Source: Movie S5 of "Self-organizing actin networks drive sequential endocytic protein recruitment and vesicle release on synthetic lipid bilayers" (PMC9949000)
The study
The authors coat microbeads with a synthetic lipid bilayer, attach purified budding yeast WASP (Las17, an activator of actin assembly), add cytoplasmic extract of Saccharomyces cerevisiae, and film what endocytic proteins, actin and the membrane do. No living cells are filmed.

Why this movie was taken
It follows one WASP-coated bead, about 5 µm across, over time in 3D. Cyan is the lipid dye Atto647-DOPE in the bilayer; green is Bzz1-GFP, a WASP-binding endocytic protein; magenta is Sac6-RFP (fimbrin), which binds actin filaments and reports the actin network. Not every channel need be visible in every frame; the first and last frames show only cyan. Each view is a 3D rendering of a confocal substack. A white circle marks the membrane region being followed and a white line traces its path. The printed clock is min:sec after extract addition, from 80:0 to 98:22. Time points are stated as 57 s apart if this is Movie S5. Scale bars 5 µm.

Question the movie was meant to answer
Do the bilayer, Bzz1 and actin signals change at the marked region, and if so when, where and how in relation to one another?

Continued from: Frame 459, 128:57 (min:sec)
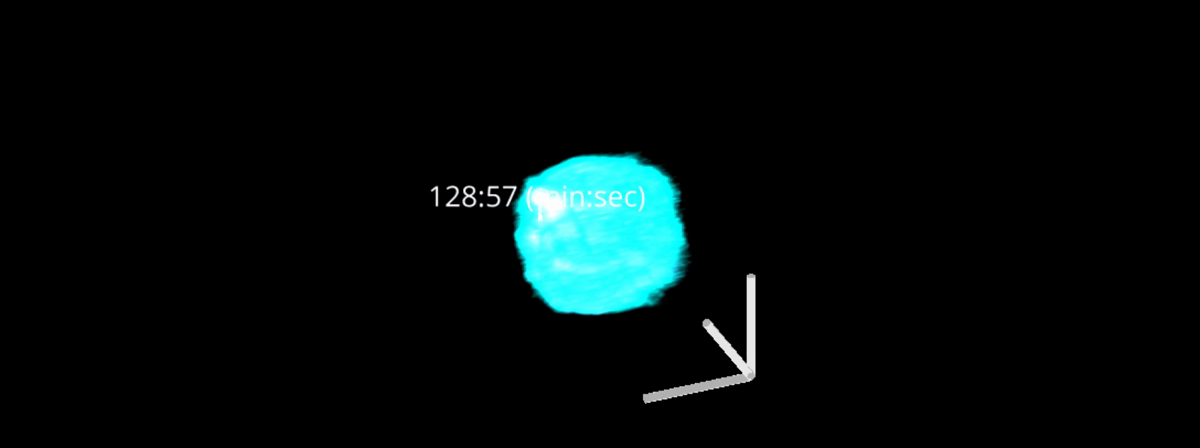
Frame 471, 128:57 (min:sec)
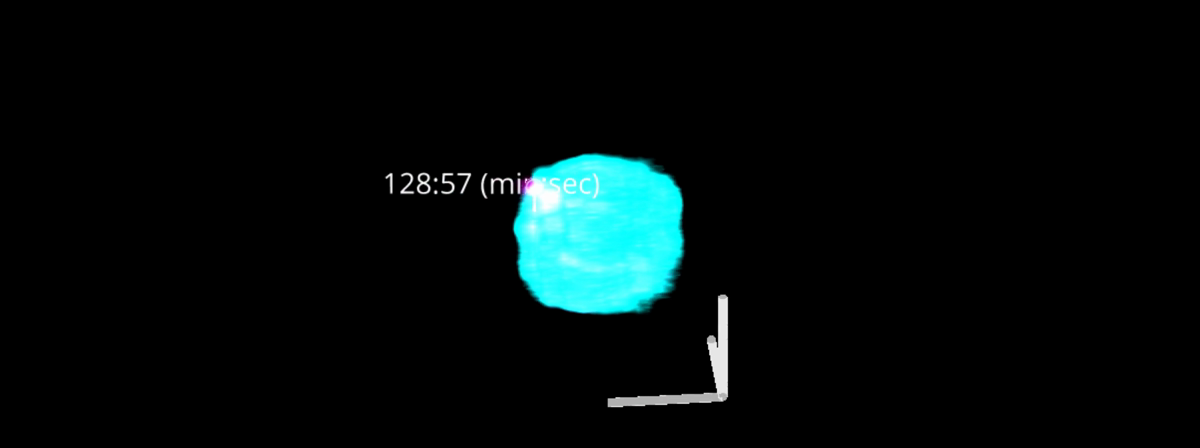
The system is still held at 128:57, so the turn shows no new actin assembly, but it brings the actin at the marked site back into profile. As this face of the bilayer swings toward the rim, a small Sac6 patch appears just beyond the lipid outline, on the outward side of the dense Sac6–lipid focus and roughly half a micron from it. It was hidden against the bead before, so it is uncovered, not newly assembled.

This is what the earlier parallax predicted, and it strengthens the view that the network projects from its base on the bilayer, probably because Las17 keeps adding actin there. The emerging edge shows Sac6 with little lipid, so some of the network extends beyond detectable membrane. Any lipid in the tracked spot would have to be narrower than the actin around it, but the clock covers part of the site.

The flank focus shows no comparable Sac6 outside the bilayer yet. Bzz1 timing remains unresolved.

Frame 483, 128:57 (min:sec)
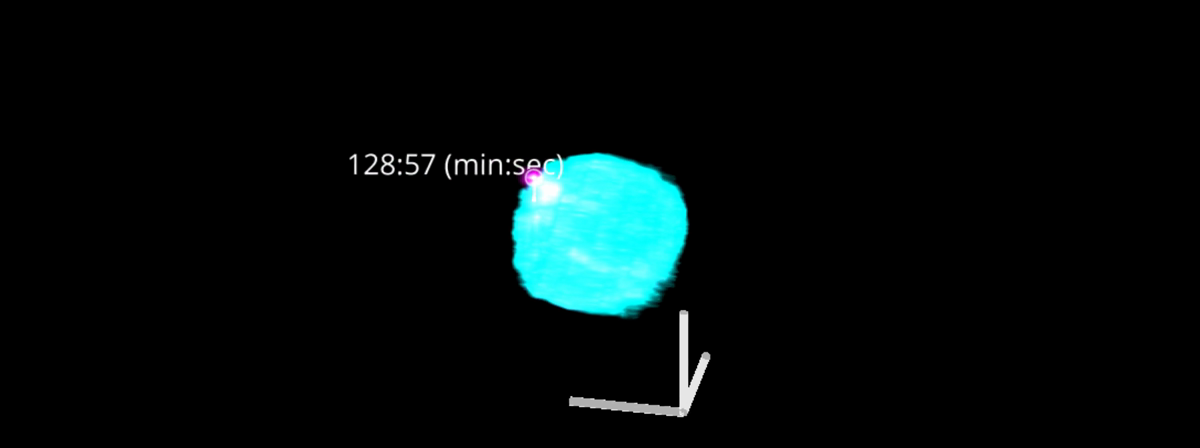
The system is still held at 128:57, so the bead only turns; no actin assembles and no membrane moves. The clock has largely moved off the marked site, and more of the Sac6 patch is exposed beyond the bilayer, with the tracked spot now lying inside it. This places the tracked spot within the outer actin network, about 0.7 µm from the dense Sac6–lipid focus in projection. It fits network pushed outward from its Las17-bound base.

From this side the spot is mostly Sac6, with only some paler signal toward the bead. The compact bright body seen from the opposite side at the same instant cannot have gone, so Sac6 in front of it probably hides it. The lipid body would then lie toward the far side of the actin rather than at its centre.

The flank focus nears the rim without Sac6 showing outside the bilayer, but it has not reached profile, so the thickness of actin there cannot be judged. Bzz1 at this site remains unresolved.

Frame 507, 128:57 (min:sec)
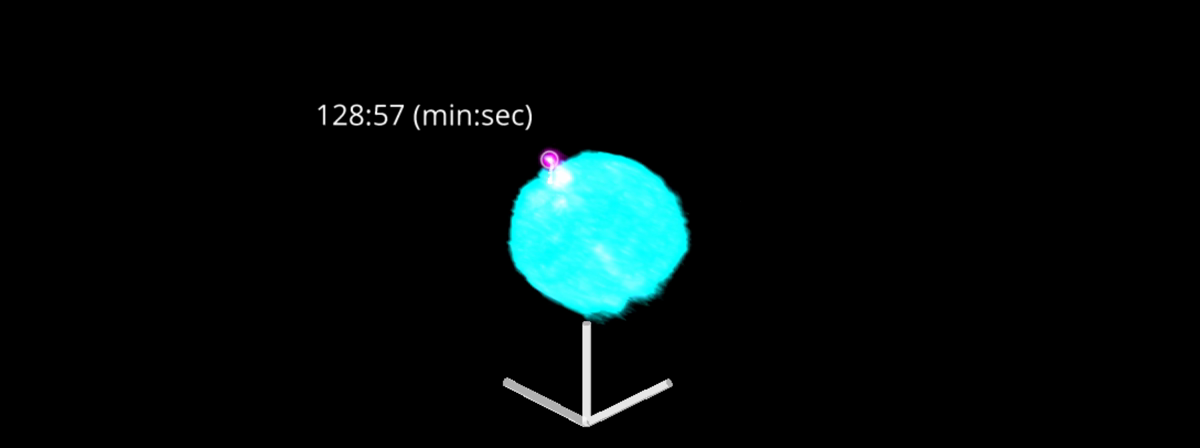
The system is still held at 128:57, so actin and membrane do not advance, but this angle gives a clear profile of the marked site. The tracked spot stands just outside the bilayer, clear of the clock, and Sac6 surrounds it and continues beside it along the bilayer's edge. The dense Sac6–lipid focus lies beneath, about 0.8 µm away. This fits a broad actin cap whose outer part was pushed away from its Las17-coated base.

The pale body inside the circle comes back into view as the Sac6 in front of it turns aside, which supports a real object within the actin rather than a mark on the image. The thin line running from it toward the base is the drawn track, so a continuous membrane tube cannot be read from this view.

The flank focus turns inward without ever reaching profile, so its actin thickness stays unknown. It stays distinct from the main focus, supporting a second site. Bzz1 at this site remains unresolved.

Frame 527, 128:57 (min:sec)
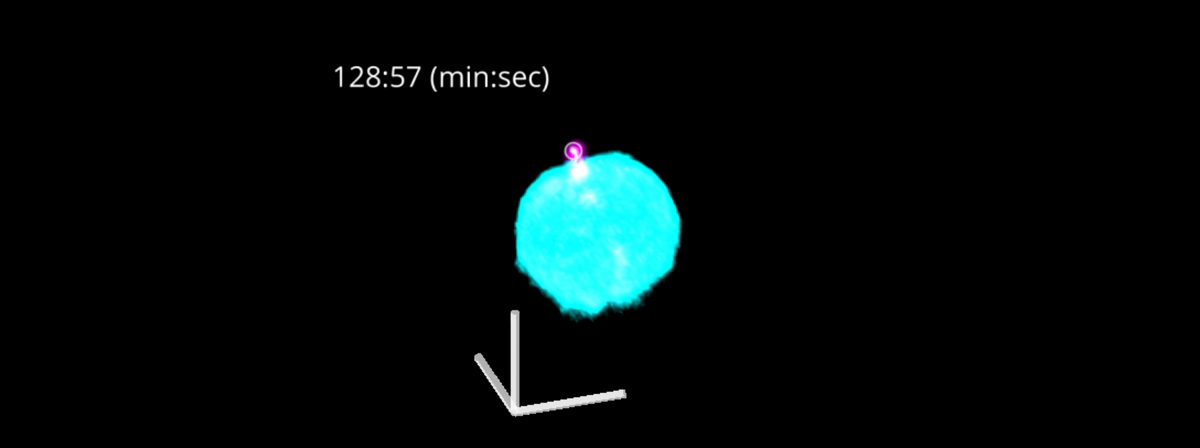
The system is still held at 128:57, so actin and membrane do not advance, but the turn tests the profile seen just before. The tracked spot stays clear of the bilayer outline, still 0.7–0.8 µm from the dense Sac6–lipid focus, while Sac6 surrounds it and extends along one side. A stable separation across angles supports a real outward projection, probably actin network displaced as Las17 keeps nucleating filaments beneath it.

A compact pale core is clear within the Sac6, inside the circle. It matches the rounded body that left the bilayer before any track was drawn, so it is probably lipid carried into the network. Sac6 saturates over much of it, so some Bzz1 could be included, and the drawn track hides any tube behind it.

The flank focus moves with the main one and stays distinct. A fainter elongated patch farther down the same face also moves with them and keeps its form, so my doubt about the fainter areas was too broad: this one is probably a thin actin patch.

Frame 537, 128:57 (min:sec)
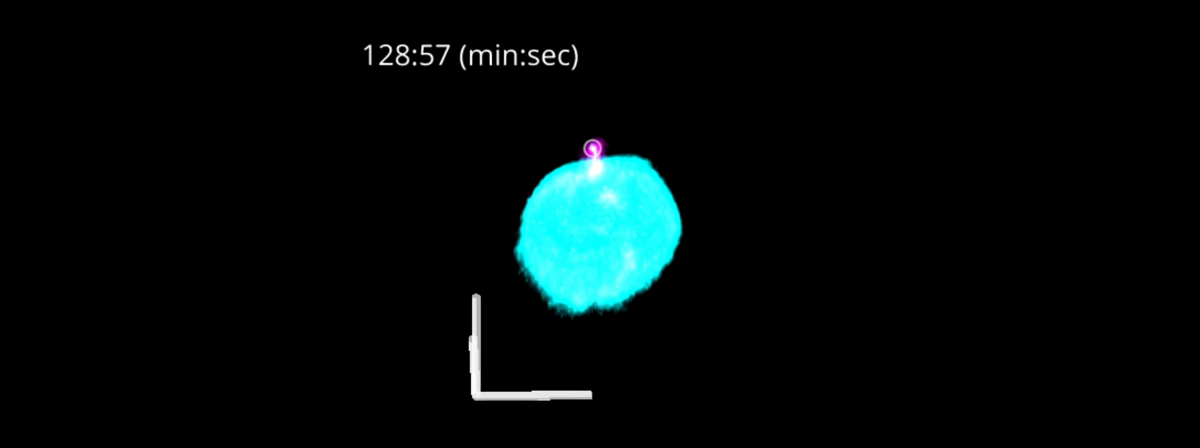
The system is still held at 128:57, so this turn shows no new actin assembly or membrane movement. It does bring the marked site closer to a straight profile. The dense Sac6–lipid focus now looks narrower and stretched outward, and the tracked spot sits almost directly above it, about 0.75 µm away and clear of the bilayer. This supports a dense actin base with network displaced outward from it, as expected if Las17 keeps nucleating filaments at the membrane.

Sac6 now shows on both sides of the spot, so the one-sided extension I described depended partly on viewing angle. From here the exposed network is about 1.3 µm wide, so the nearly 2 µm cap seen earlier is probably elongated rather than round, or partly hidden against the bilayer.

The drawn track spans the gap from base to spot and covers any lipid neck, whose best evidence remains the waist seen at 128:27, before the track was drawn. The flank focus stays separate. Whether the body is still attached, and whether it holds Bzz1, remain unresolved.

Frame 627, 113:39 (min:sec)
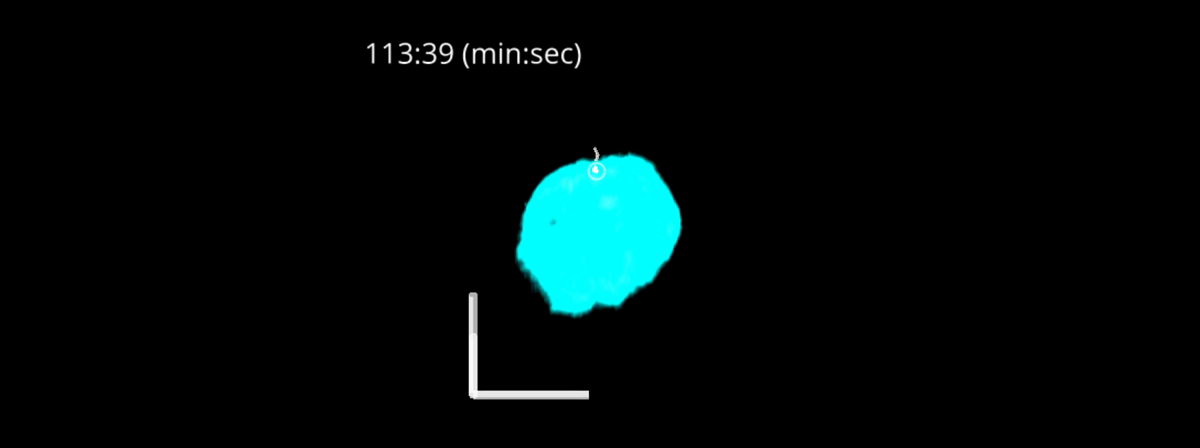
The playback now runs backward, so in true order actin builds at the marked site from 113:39 while the membrane stays still, and outward movement follows. Sac6 inside the circle climbs about tenfold by 121:18 with no net displacement. The spot then starts to move at about 122 min, Sac6 shows beyond the bilayer by 123:21, and by 128:57 the spot has gone about 1 µm, in steps of 0.25, 0.3 and almost 0.4 µm per 2.5 min. That pace suits a network fed from Las17 at its base, quickening as actin accumulates. A dense Sac6–lipid focus remains where the spot started, as expected if assembly continues there.

In this replay the whole track is drawn throughout, so the line outside the bilayer at 113:39 and the bright mark in the circle are annotation. The first pass carried no line up to 128:27, yet the same bright body left the bilayer there, so the replay does not weaken the reading of lipid carried outward.

The flank focus is present throughout without projecting. Detached lipid appears briefly at 116:12, another passing fragment. No Bzz1 appears on the coat or in the exposed actin.

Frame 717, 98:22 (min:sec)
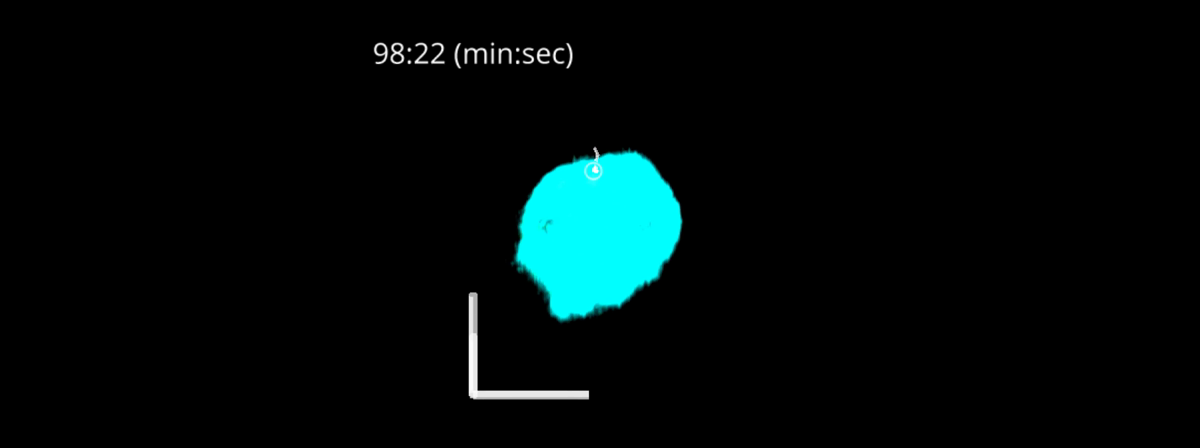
The reversed playback now replays the quiet phase, so in true order the bilayer at the marked site holds its position from 98:22 to 113:39. The tracked spot shifts only about 0.15 µm, mostly sideways along the membrane, with no outward step. The last Bzz1 along the flank fades below detection by about 103 min, and Sac6 only then begins to rise: faintly at the flank focus from about 109 min, clearly by 113:39, along with weaker pale areas across the coat. At the marked site Sac6 is just detectable at 113:39. On the coat as a whole, Bzz1 therefore comes and goes before this wave of actin, although bleaching may contribute to its loss.

The flank focus returns rather than appears for the first time, since weak Sac6 lay there at 80 min and faded by about 95 min. Actin patches may disassemble and regrow where Las17 or its partners are dense. The focus becomes clear several minutes before the marked site brightens, as if local networks build up at different times on a general rise.

The ragged hollow smooths and the lipid-poor patches shrink, leaving one compact gap at 113:39. A lipid fragment seen only at 100:55 is again passing debris. Bzz1 shows no recruitment at the marked site, though saturated lipid could hide it.

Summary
Las17 on the bilayer recruits proteins from the extract and, through Arp2/3, probably nucleates branched actin, which Sac6 crosslinks and reports. At 80 min Bzz1 lines one flank of the coat; it fades below detection by about 103 min. Until about 110 min the marked membrane is quiet, while the coat becomes angular, opens small lipid-poor gaps and then smooths. Lipid strands and lumps on or near the bead last single time points, about half a minute, and are probably debris. Sac6 rises over the coat from about 112 min, first clearly at a flank focus. Inside the marked circle it grows about tenfold between 114 and 121 min. The marked region starts moving at about 122 min, Sac6 projects beyond the bilayer by 123:21, and by 128:57 the spot is about 1 µm out with a dense Sac6–lipid focus at its base. A compact body, probably lipid, travels out inside the actin. This fits assembly at the membrane pushing older network away and taking membrane with it; outward here corresponds to inward in a cell. The rotation at 128:57 adds geometry, not time, and the later frames replay events in reverse.

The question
Actin answers it best: Sac6 accumulates at the marked region for several minutes before outward movement begins at about 122 min (circle and Sac6, 113:39–122:20). Membrane follows: a bulge at 126:25 becomes a rounded body about 0.4 µm across, with a narrowed waist to the coat, at 128:27. The tracking line is not yet drawn in those frames, so the body is not annotation, and one side shows lipid signal where Sac6 is not saturated. Whether the body is still attached or has pinched off is not resolved, because blur could fill the waist and the line covers it afterwards. Bzz1 is visible on the coat before the main actin rise and is not detected in the exposed actin. Another bead in the study, without lipid dye, likewise carries Bzz1 at 80 min, before large Sac6 patches build. At the marked site itself, saturated lipid and Sac6 could hide Bzz1, so its local timing stays open. Separate, unsaturated channels would settle it.

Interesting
First, sites build up at different times, and only the marked one clearly carries a body outward. In living yeast, actin assembly starts once WASP and WIP reach a threshold (PMC5559269); uneven Las17 density here could act similarly. I am fairly confident in separate sites, not in the cause. The flank focus holds weak Sac6 at 80 min, loses it by about 95 min and regains it, so actin may come and go there. Labelling Las17 and varying its density would test this.

Second, the spot takes about seven minutes to move 1 µm, about 0.13 µm per minute, whereas the whole endocytic process in yeast takes about a minute (PMC8129110). Diluted extract, missing regulators or weak coupling could explain this. The pace is fairly secure, the explanation a guess. Adding Sla2 and Ent1, which transmit actin force to membrane in cells (PMC8129110), or an Arp2/3 inhibitor, would test it.

Third, Bzz1 fades from the coat as the lipid-poor gaps open, and some gaps show Bzz1 inside. Bzz1 leaving, bleaching and protein pinning of lipid are all possible; confidence is low. Photobleaching recovery of Bzz1 and lipid, with and without extract, would help.

